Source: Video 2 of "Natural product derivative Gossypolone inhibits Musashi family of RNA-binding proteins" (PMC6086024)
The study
The authors test gossypolone (Gn), a natural product derivative, as a candidate small molecule acting on the Musashi RNA-binding proteins, using binding assays, human colon cancer cell lines and mouse xenografts.

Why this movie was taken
It is one of a pair of live-cell time lapses of DLD-1 human colon cancer cells, one with 20 µM Gn and one with the DMSO solvent alone. The caption does not say which is which; from the file order, the text and the frames this is most likely the DMSO control (0.1% DMSO, no Gn). Imaging was on an EVOS FL Auto system and the images were cropped in ImageJ. Single greyscale panel, transmitted light (looks like phase contrast), with no fluorescent marker. The printed clock runs from 00:00:00 to 72:00:00 (hours first); 217 frames, so about 20 min per frame. Scale bar 20 µm (printed as "uM").

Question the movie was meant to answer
How do the number, shape, internal appearance and fate of the cells change over three days in this condition?

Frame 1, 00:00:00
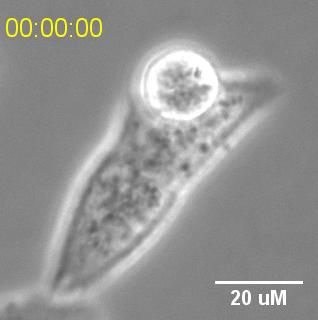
DLD-1 cells are colon carcinoma cells that grip the dish through integrin adhesions, hold onto one another through cadherin junctions, and multiply as spreading epithelial islands. An APC mutation keeps their Wnt signalling high, and mutant KRAS adds growth drive. Musashi proteins bind target mRNAs, and other work links them to repressed translation of Numb and APC, which would favour Notch and Wnt activity. Gossypolone is meant to block that binding; this movie, probably the solvent control, should show what the cells do over three days without it: divide, spread, or die.

At the start the island is tiny. A well-attached, tapered body about 70 µm long, possibly two cells abutting, is stretched between anchored ends, and its flat cytoplasm is full of dark granules, probably mitochondria, lysosomes or lipid droplets. Its continuous edge and lack of blebs suggest healthy, adherent cells. A rounded cell about 16 µm across sits against its upper part, thick enough to refract brightly. It may have rounded for mitosis, with its mottled interior including condensed chromosomes, or it may be poorly attached or dying; no clear metaphase plate settles this. Another cell touches the lower tip. Whether the round cell divides, respreads or breaks up will decide between these.

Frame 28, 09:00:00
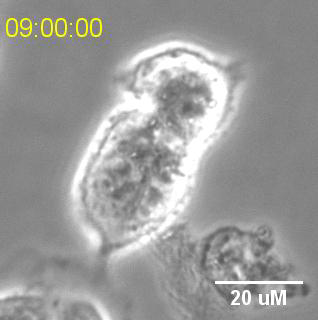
The rounded cell was in mitosis. At 01:00 it lengthens with two parallel dark bands inside, which fits separating chromosome sets in anaphase, and by 01:20 it has cleaved into two refractile daughters joined in a figure-eight. This fits cytokinesis by an actomyosin ring and argues against the cell having been poorly attached or dying. At 02:20 the daughters' outlines close into one oval, and by 02:40 a single dome stands there around one granular mass, with a thin rim of cytoplasm creeping over its outer side. The daughters probably overlap, one spreading around the other; fusion after failed abscission is not excluded.

Over the next six hours the island slowly compacts, from about 70 to 50 µm long, as its tapered ends draw in and its edges thicken and brighten. Cadherin junctions coupled to contractile actomyosin, outpulling the integrin anchors, would do this; loss of adhesion is an alternative, but the cells stay together and show no blebbing.

A ragged, dark, granular body, without the bright edge of an intact cell, drifts in beside them at 03:20 already in this state. It is probably the remains of a dead cell; it shifts position over the hours, and its death was not seen.

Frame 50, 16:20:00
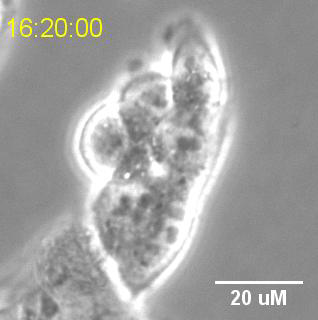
The island reverses its compaction and spreads again, so the earlier contraction was a reversible balance between pull and grip, which weakens loss of viability as an explanation. Its notch fills by 11:20, and by 12:40 it has lengthened from about 50 to 63 µm, with flatter cells showing dark bodies inside, some probably nucleoli. As the dome at its upper end thins, a bright boundary appears across it at 12:20 and leaves two cells side by side, so the daughters born there had probably overlapped rather than fused. The outer one then extends as a finger with a dark, changing tip at 15:00, probably an actin-driven ruffle advancing over new integrin contacts while its base stays joined to the island.

Between 15:00 and 16:20 one flank changes quickly: a smooth, refractile cell bulges out, boundaries sharpen and a bright gap opens inside the island. Mitotic rounding is likely; detachment or early death is possible, though there is no clear blebbing. No metaphase plate or furrow is clear.

The ragged body changes shape and leaves its place beside the island, as loose remains would, while the lower neighbour flattens against the island.

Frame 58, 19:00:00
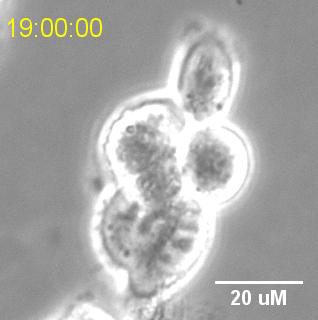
The bulging flank cell was probably in mitosis, and the island gains another pair of daughters. The cell stands up as a bright dome at 16:40, and by 17:20 two granular bodies sit across a bright constriction. The upper one has a ragged, blebby margin, common when cortical tension peaks in cytokinesis; because that edge smooths within the hour and both bodies rejoin the island, early death is now less likely. By 18:40 the upper daughter has a clear, thin rim, probably cytoplasm respreading, while its sister lies flatter below.

On the opposite flank, a second cell separates from its neighbours at 18:40 and becomes a sphere about 15 µm across by 19:00. Its dark, nucleolus-like body is no longer distinct, so RhoA-driven cortical tension with integrin release at mitotic entry is likely. Chromosomes are not resolved, so detachment remains possible. Its rounding sets off the finger cell as a separate oval, still touching the island, whose lower tip draws in and blunts.

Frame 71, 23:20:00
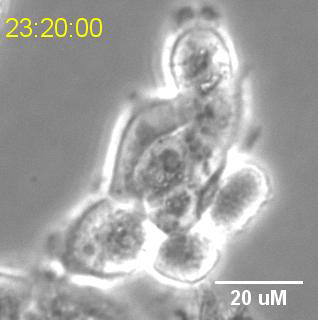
The island keeps proliferating, with three divisions in just over four hours. The flank sphere was indeed in mitosis: by 19:40 it is two daughters, each about 11–12 µm across, so detachment is ruled out. Both flatten back over the next two hours, the upper one beneath the finger cell, probably as cortical tension falls and integrin contacts re-form.

A second cell, on the lower left flank, is a sphere from 19:20 to 20:00. By 20:40 two granular bodies lie side by side in a waisted outline, which fits cytokinesis, and they press together over the next hour. By 22:00 one is respreading around a ring-like body, probably a nucleolus, while the other is hidden by overlap.

The lower cell with the barred interior is still flat at 22:00, a bright sphere by 22:20 and two daughters by 23:20, one already oval. This sequence fits mitotic rounding and cytokinesis in about an hour, though chromosomes are not resolved.

In the island's centre, flattened cells now show a nucleus-like region with a dark nucleolus and a thin lamella, consistent with return to interphase. No cell visibly dies.

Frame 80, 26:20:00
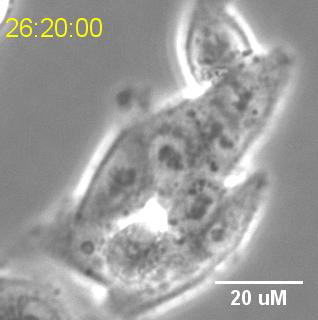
The island is now converting its newly divided cells back into flat, adherent epithelium, with no new cleavage visible. The two lower daughters press against the island by 24:00; the outer one has a scalloped, refractile edge until about 24:40, then both flatten. By 26:20 their flank is a long, thin sheet, with a dark nucleolus in a clear nucleus. Blebbing that resolves into spreading fits relaxation of the mitotic cortex as integrin contacts re-form, and argues against apoptosis.

The older cells spread too. A lamella pushes outward beneath the finger cell from 24:00, probably through actin polymerisation, while the finger cell stays thicker and becomes pointed. Nuclei with dark nucleoli stand out as the sheet thins, consistent with interphase.

The lower cells join around a bright gap, more likely uncovered dish brightened by thick neighbours than a true lumen. Beside it, a granular mound lies over flat cytoplasm with a round, nucleolus-like body; these are probably the lower-left cell's two daughters, one still tall and the other already spread beneath it.

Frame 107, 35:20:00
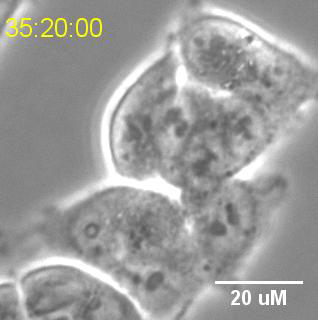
The island spends these nine hours rearranging its contacts rather than visibly dividing: no cell rounds into a sphere or cleaves, and most keep dark nucleoli, consistent with interphase. From 28:00 the flank cell pushes a thin, dark-tipped protrusion upward, probably actin ruffling, while the finger cell broadens into a lamella by 34:00, then thickens again around its nucleus.

Between 32:20 and 34:00 the flank cell withdraws from the lower cells and the old gap opens to the outside as a cleft. By 35:20 it has a smooth, convex edge against the upper group, leaving two lobes joined by a narrow bridge. Actomyosin tension outpulling some cadherin contacts would explain this, and so would early mitotic rounding; no cell breaks up.

Below, the granular mound loses its bright border after 32:20 and flattens between two nucleolus-bearing regions. This fits overlapping daughters levelling out; their membranes are not resolved, so two nuclei sharing one cytoplasm after a regressed cleavage remains possible. The neighbouring colony now presses close, still separated by a bright border.

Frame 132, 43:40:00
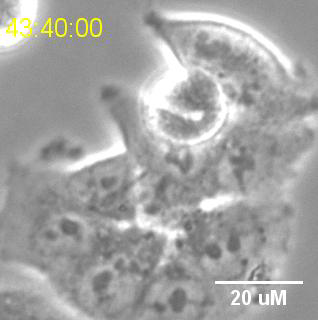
The island is dividing again. The convex flank cell is a refractile sphere about 16 µm across by 36:00, so the earlier opening of the cleft was probably mitotic rounding rather than simple junctional tension. By 37:00 the sphere is two lobes, one granular and one intensely refractile, which fits cytokinesis about an hour after rounding. The daughters then overlap as a single bright dome for more than three hours before its rim fades; by 41:00 two granular bodies lie side by side across a bright boundary, one flattening around a nucleolus while the other stays compact. Meanwhile the lower lobe spreads up against the upper group, reconnecting the sheet and leaving only small gaps.

Above them, a flat cell with a horseshoe-shaped nucleolus at 42:20 loses its clear nuclear outline by 43:00 and by 43:40 is a sphere about 19 µm across, probably in mitosis. A bright, one-sided indentation cuts into it. So soon after rounding, a membrane fold, a vacuole or an overlapping cell edge is likelier than a cleavage furrow. Beside it, the finger cell fans out, with a probable actin ruffle at its tip.

In the lower sheet the former granular mound stands out at 36:20 as a separate, bounded cell between nucleolus-bearing neighbours, which favours two cells there over one binucleate cell. No cell visibly dies.

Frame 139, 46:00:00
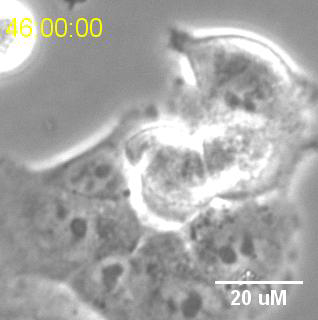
The island completes another division, then pulls its upper cells together. The sphere above the flank stays whole until 44:20, and its one-sided indentation shallows rather than deepens. By 44:40 it has become two round daughters, so cleavage is fast, fitting an actomyosin ring closing after anaphase about an hour after rounding. By 45:20 they press together in a peanut-like pair and by 45:40 they have lost height, probably as the mitotic cortex relaxes. By 46:00 a thin line separates two granular bodies there; it may be a new junction between the daughters, or the border of another cell thickening against them.

From 45:20 the cell below draws away from the lower sheet, widening the gap into a crescent. By 46:00 its margin is convex and refractile and its nucleolus is no longer distinct. It may be rounding for mitosis, though contraction or overlap by a daughter is possible. The dark-tipped protrusion beside it withdraws, while the lower sheet stays flat with clear nucleoli. No cell in the island breaks up.

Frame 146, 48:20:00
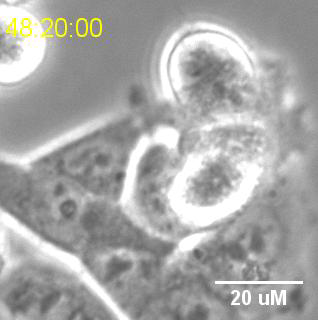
The uppermost cell is probably entering mitosis, and beneath it a second cell has probably divided beside the new pair. From 46:00 the finger cell withdraws its dark-tipped ruffle and fan; by 48:20 it is a refractile dome about 19 µm across and its nucleoli are no longer distinct. This fits cortical tension rising as integrin contacts release at its free edge, though contraction without mitosis remains possible.

Below, two bright bodies stand up at 46:20. The one on the side of the convex flank cell is a sphere clearly larger than either daughter was at 44:40, so it is more likely that cell, or one of its neighbours, rounded for mitosis than a daughter rising again. By 47:00 a bright cleft splits it into two granular bodies, three in all, which would fit cytokinesis; by 47:20 it shows bleb- or vacuole-like structures, and by 47:40 only one tall, oval body remains beside a flatter, crescent-shaped cell. Overlap hides which cells flattened, and merging of daughters after failed abscission is not excluded.

The lower sheet stays flat, with nucleoli consistent with interphase, and no fragmentation establishes a death.

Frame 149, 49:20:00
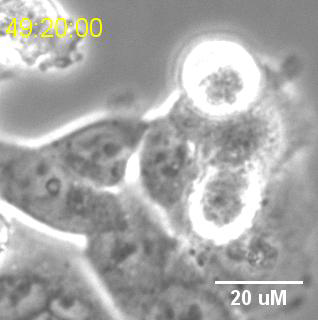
The uppermost cell completes its rounding, probably for mitosis. At 48:20 its dome still merged into the cells below; it narrows at 49:00 and by 49:20 is a sphere about 17 µm across with a continuous bright rim. Rising cortical tension and release of basal integrin contacts would do this, but chromosomes are unresolved and no daughter pair is clear.

Beneath it, the granular cap beside the tall oval body spreads into flatter cytoplasm while the oval stays thick. This favours two cells respreading unevenly over one merged cell, though overlap still hides their membranes. The crescent-shaped cell also flattens, its nucleolus-like bodies become distinct, and the gap beside it shrinks as neighbours regain contact. It is probably in interphase, but whether it is the original flank cell or a daughter remains unclear.

Outside the island, a neighbour that had stood as a smooth sphere for about six hours changes most abruptly: after 48:40 its refractile edge breaks up into ragged, bleb-like protrusions. The island's cells cleaved within about an hour of rounding, so a stalled mitosis or a poorly attached cell turning to early death is likelier than ordinary mitotic-exit blebbing; later respreading or fragmentation would decide.

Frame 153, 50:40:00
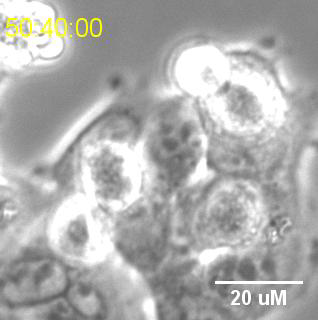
The island completes two more divisions within 80 minutes. The uppermost sphere was indeed in mitosis: it stays whole through 50:00 and is two daughters by 50:20. By 50:40 one remains a compact sphere while its sister is already lower, with a ragged rim, so respreading is again uneven.

In the lower sheet, the flat cell with the ring-shaped nucleolus draws in its edge at 49:40. By 50:00 it is a sphere about 20 µm across and the nucleolus is gone, fitting mitotic entry. It cleaves by 50:40, about an hour after that nucleolus was last visible. Its flat neighbours hold their place around it, probably through retained junctions.

The tall oval body loses its bright rim and flattens, and a boundary now separates it from the spread cell above, which argues against a merged pair.

Outside the island, the blebbing neighbour has not respread; by 50:40 it carries large, smooth, rounded blebs. Death is now likelier than mitotic-exit blebbing, but unproven.

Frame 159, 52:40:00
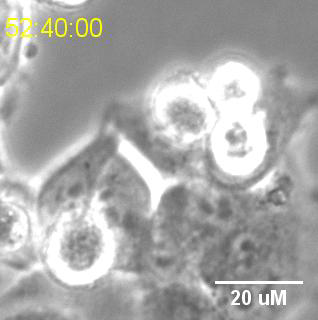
The lower pair is returning unevenly to the sheet, while the uppermost cells remain rounded and probably gain another division. After 50:40 the lower daughters press into an elongated body; by 52:00 one end flattens, and by 52:40 a flat, nucleolus-bearing cell lies beside a sphere about 16 µm across. One daughter has probably respread while its sister stays rounded, though regressed cytokinesis under an overlapping neighbour is possible.

The uppermost pair closes into one oval dome by 51:20. From 51:40 a large sphere stands beside a smaller body, and at 52:20 that sphere is as wide as the mother cell was at 50:00. By 52:40 two smaller bodies take its place, making three. Since one daughter could not fill such a sphere, a second cell rounding beneath the pair and cleaving is the likelier reading; re-fusion of the daughters, multipolar cytokinesis, or stacked cells sliding apart are possible.

Between these groups a Y-shaped cleft widens, probably where contractile tension outpulls cadherin contacts. The former tall oval flattens into nucleolus-bearing sheet, fitting interphase. The blebbing neighbour leaves view, its fate unresolved.

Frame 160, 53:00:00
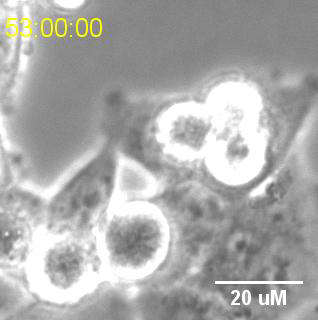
A cell in the lower sheet rounds up abruptly, probably to enter mitosis. At 52:40 it lay flat along the cleft with dark, nucleolus-like bodies; twenty minutes later its place is taken by a refractile sphere about 16–18 µm across, filled with granular material and without distinct nucleoli. Such speed fits rising RhoA-driven cortical tension with release of integrin contacts, though chromosomes are not resolved. The nearby daughters cleaved just over two hours ago, too recently for a full cell cycle, so this is more likely an older neighbour; a respread daughter contracting again is possible.

As it rounds, the cleft becomes an enclosed, triangular gap over bare dish. The flat cell beside it narrows but keeps its nucleolus-like bodies and its attachment at the apex, while the earlier sphere, displaced outward, remains tall.

The three upper bodies pack together without flattening, so their origin stays unresolved. The leftmost loses some of its ragged rim, so there is no clear sign of its breaking up.

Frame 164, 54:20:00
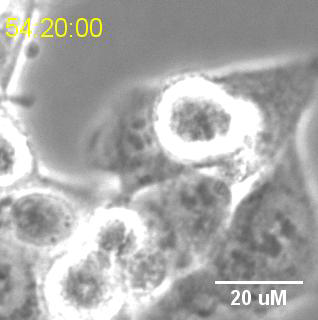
The newly rounded cell in the lower sheet probably divides, about an hour after rounding. It stays whole through 53:40; by 54:00 two smaller granular bodies, each about 10–12 µm across, lie beside the older displaced sphere, and one is already less refractile, fitting cytokinesis with uneven respreading. One doubt remains: the upper body stands where the flat, apex-anchored cell was, and that cell shrinks to a small dark remnant. It may instead have rounded up while the sphere lost height.

The triangular gap closes by 54:20, as its neighbours regain contact. The cell beside it takes on a convex edge but keeps its nucleolus-like bodies, so contraction is likelier than mitosis.

Above, the three bodies draw into one oval dome by 54:00, through stacking, respreading beneath one another, or fusion after failed cytokinesis. A nucleolus-bearing cell emerges beside it behind a thin lamella, which favours some respreading.

At the left margin, a granular cell becomes a smooth, weakly refractile oval; it may be flattening, or swelling with early membrane damage.

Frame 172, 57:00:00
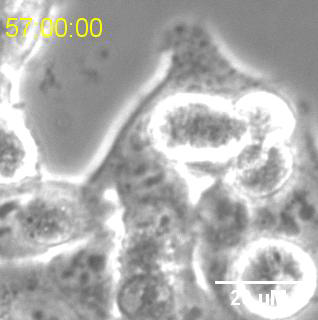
The upper group completes another probable division while the lower cells return to the sheet. At 55:40 the flat cell beside the oval dome has a curved, retracting edge; by 56:00 a sphere about 15 µm across stands there. A bright line splits it at 56:40, and by 57:00 two bodies lie together, fitting rapid mitotic rounding and cytokinesis. A stacked body sliding out could explain the sphere, but not easily its split. The dome elongates without flattening, so its origin stays unresolved.

Below, the rounded bodies merge in outline, then lose their bright rim between 56:00 and 56:40, probably as cortical tension falls and integrin contacts spread them. Nearby, a sphere about 19 µm across appears by 56:40, probably another mitotic entry, with no furrow yet.

At the free edge, dark ruffles from 55:40 become a broad protrusion, probably actin-driven, with taut, concave sides. The left-margin oval now lies within spread cytoplasm, favouring flattening over membrane damage.

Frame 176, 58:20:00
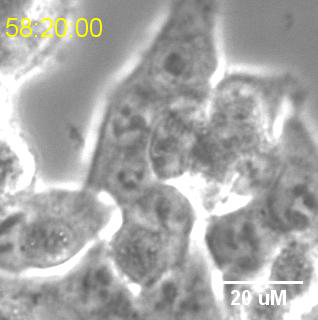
The island divides once more at its lower edge while its upper rounded cells begin to lose height. The large sphere was in mitosis: it is constricted into two lobes by 57:20, and by 57:40 it is two bodies, one already thin-rimmed. The bright borders fade by 58:20, fitting falling cortical tension and integrin-based respreading.

Above, the latest pair loses its separate outlines by 57:40, and the oval dome loses its refractile rim between 57:20 and 58:00, but a thick granular mass remains rather than flat sheet. A notch and a curved boundary now divide its cytoplasm, favouring several overlapping cells over one fused cell, though a multinucleate cell remains possible.

The free-edge protrusion lengthens beyond view, and a nucleus with one large nucleolus becomes clear inside it, either drawn forward by actomyosin or revealed by thinning. Other flank nuclei also show dark nucleoli, consistent with interphase.

Meanwhile bright clefts widen between the lower cells, whose edges become convex, probably as contraction outpulls some cadherin contacts. Their persistent nucleolus-like bodies argue against mitotic entry, and no cell clearly dies.

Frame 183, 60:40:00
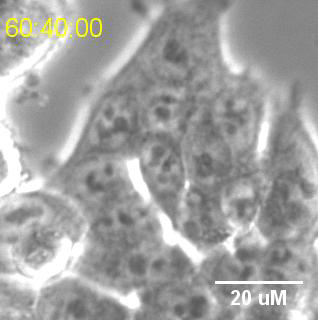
The island now finishes turning its upper rounded cells back into flat epithelium, with no new cleavage visible. From 58:40 to 59:20 the granular mass first draws into a compact dome, then loses its height within about an hour, probably as cortical tension falls and integrin and cadherin contacts spread it. By 60:40 several nucleus-like regions with dark nucleoli occupy its place, with a thin boundary among them. This favours several cells over one fused cell, although two nuclei on one side may share cytoplasm.

Below, granular cells regain distinct nucleoli between 59:20 and 60:00, consistent with return to interphase. They spread across the clefts, leaving a narrow diagonal slit, so the earlier separation was reversible. The outer flank also advances over bare dish.

At the left, the granular oval rounds up, and a bright crescent forms around an inner body. Overlap with another cell, a vacuole or cell engulfment could explain this; its persistent dark bar gives no clear sign of mitosis.

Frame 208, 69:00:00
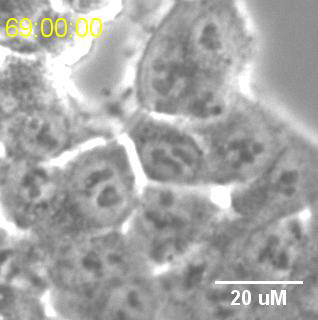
The island settles into crowded, largely interphase epithelium while its margins keep cycling. Most of its cells keep nuclei with dark, lobed nucleoli throughout, and former clefts narrow into lines between polygonal neighbours, probably as cadherin contacts are remade.

At the left, the oval with the inner crescent loses its dark bar and is a plain sphere about 16 µm across by 62:00, so mitosis is now likelier than a vacuole or engulfment; no daughter pair is clear. On the opposite flank a flat cell rounds within 40 minutes into a sphere by 61:40, is notched at 62:20 and flattens by 63:20, probably dividing partly outside view.

The neighbouring colony closes the bare strip by 63:20 and joins the sheet. A granular cell at this contact rounds into a tall sphere by 66:00, moves outward, and by 67:20 has ragged, respreading edges in its place, leaving dish exposed; it may have divided. The taller cell above it rounds next, at 67:20, and two granular bodies share its rim by 68:20, a probable division.

Between 66:20 and 69:00 the uppermost cells draw into a smooth-edged group and separate from those below, probably through actomyosin contraction. Three nucleolus-bearing regions lie inside, either several cells or a multinucleate one. A ragged body, probably dead-cell remains, had drifted past the free edge around 62:00–64:00.

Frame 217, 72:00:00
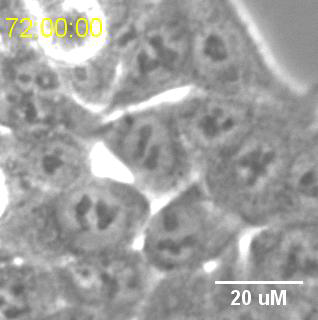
The culture ends as a nearly closed, still proliferating epithelium. Between 69:20 and 70:40 the left colony and the upper group spread over the bare dish between them, probably by actin-driven advance and new cadherin contacts. The thick granular cell there flattens until its nucleoli show. The central cell draws in at 70:00, leaving a bright gap, but is flat with barred nucleoli by 70:40, so this was transient contraction, not mitosis.

The upper group rejoins its neighbours, and its lowest nucleus ends up below the remaining slit, apart from the other two. This favours several cells over the multinucleate one I left open. The notched free edge becomes a smooth arc, probably under actomyosin tension.

By 72:00 a sphere about 16 µm across stands at the upper left, probably entering mitosis. Over three days a few cells have become a crowded sheet through repeated divisions, without a clear death in the island, consistent with solvent alone; Musashi activity is not visible here.

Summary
DLD-1 carcinoma cells alternate between flat, integrin-anchored growth and short, rounded mitoses, then rejoin neighbours, presumably through cadherin junctions. A mitotic sphere beside one or two attached cells showed two separating bands at 01:00 and cleaved by 01:20. The small island compacted by 09:00 and respread by 12:40, showing that its balance of contraction and adhesion was reversible. Divisions followed by 17:20, 19:40, 20:40 and 23:20, then none was visible until a cell rounded at 36:00 and probably cleaved by 37:00. More came at 44:40, 50:20, 50:40 and 57:40, with probable ones near 47:00, 52:40, 54:00 and 56:40. Cells usually cleaved about 40–80 minutes after becoming spheres, and flattened over the next few hours, when dark nucleoli reappeared, consistent with interphase. Upper rounded bodies stayed stacked longer, from about 52:40 until 60:40. Clefts opened where cells rounded or contracted and usually closed again. After 63:20 the neighbouring colony joined, and by 72:00 a crowded, nearly closed sheet remained, with one sphere probably entering mitosis.

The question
The movie answers this well for one field. Cell number clearly rises, from a few cells (00:00) to a crowded sheet with a dozen or more nucleolus-bearing regions (72:00), though immigration and cells leaving the crop prevent an exact count. Shape cycles between flat (26:20), rounded (49:20) and flat again (72:00). Granular cytoplasm and dark nucleoli persist, without progressive vacuolation. The main fate is division; no island cell clearly dies. An outside neighbour stayed round for about six hours, blebbed at 49:20–50:40 and probably died, but left view. The paired movie differs sharply: its main cell spreads without dividing, rounds and blebs at about 50:00 and has lost its refractile edge by 64:00, while a neighbour divides near 10:00 and later fills with clear vacuoles. This supports the present movie as the solvent control. With one field per condition, the pair suggests a Gn effect but cannot give its size, and neither movie reports Musashi activity.

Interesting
1. Divisions cluster near 0, 17–23 and 37–58 hours, with none in the island between 23:20 and 36:00. Related cells may keep partly synchronous cycles of roughly a day. Confidence is low to moderate, because lineages were not followed. FUCCI reporters with lineage tracking over many islands would test it.

2. Daughters often respread unevenly (18:40, 41:00, 50:40, 52:40), and several pairs close into one dome within about an hour of cleavage (02:20, 37:20, 51:20). The first such dome later resolved into two cells (12:20), so overlap is a better reading than fusion there. They may inherit different adhesions or fate regulators such as Numb, or simply meet different neighbours. I am fairly sure of the pattern, but unsure of its cause. Paxillin and Numb reporters, with single cells on micropatterns, would separate these.

3. Some divisions may be abnormal: three upper bodies appeared soon after one division (47:00 and again 52:40). In both cases a sphere larger than a single daughter split, so a second mitotic cell among stacked neighbours is the likelier explanation; regressed or multipolar cytokinesis is possible, with low confidence. H2B and membrane labels imaged in three dimensions every few minutes would decide.

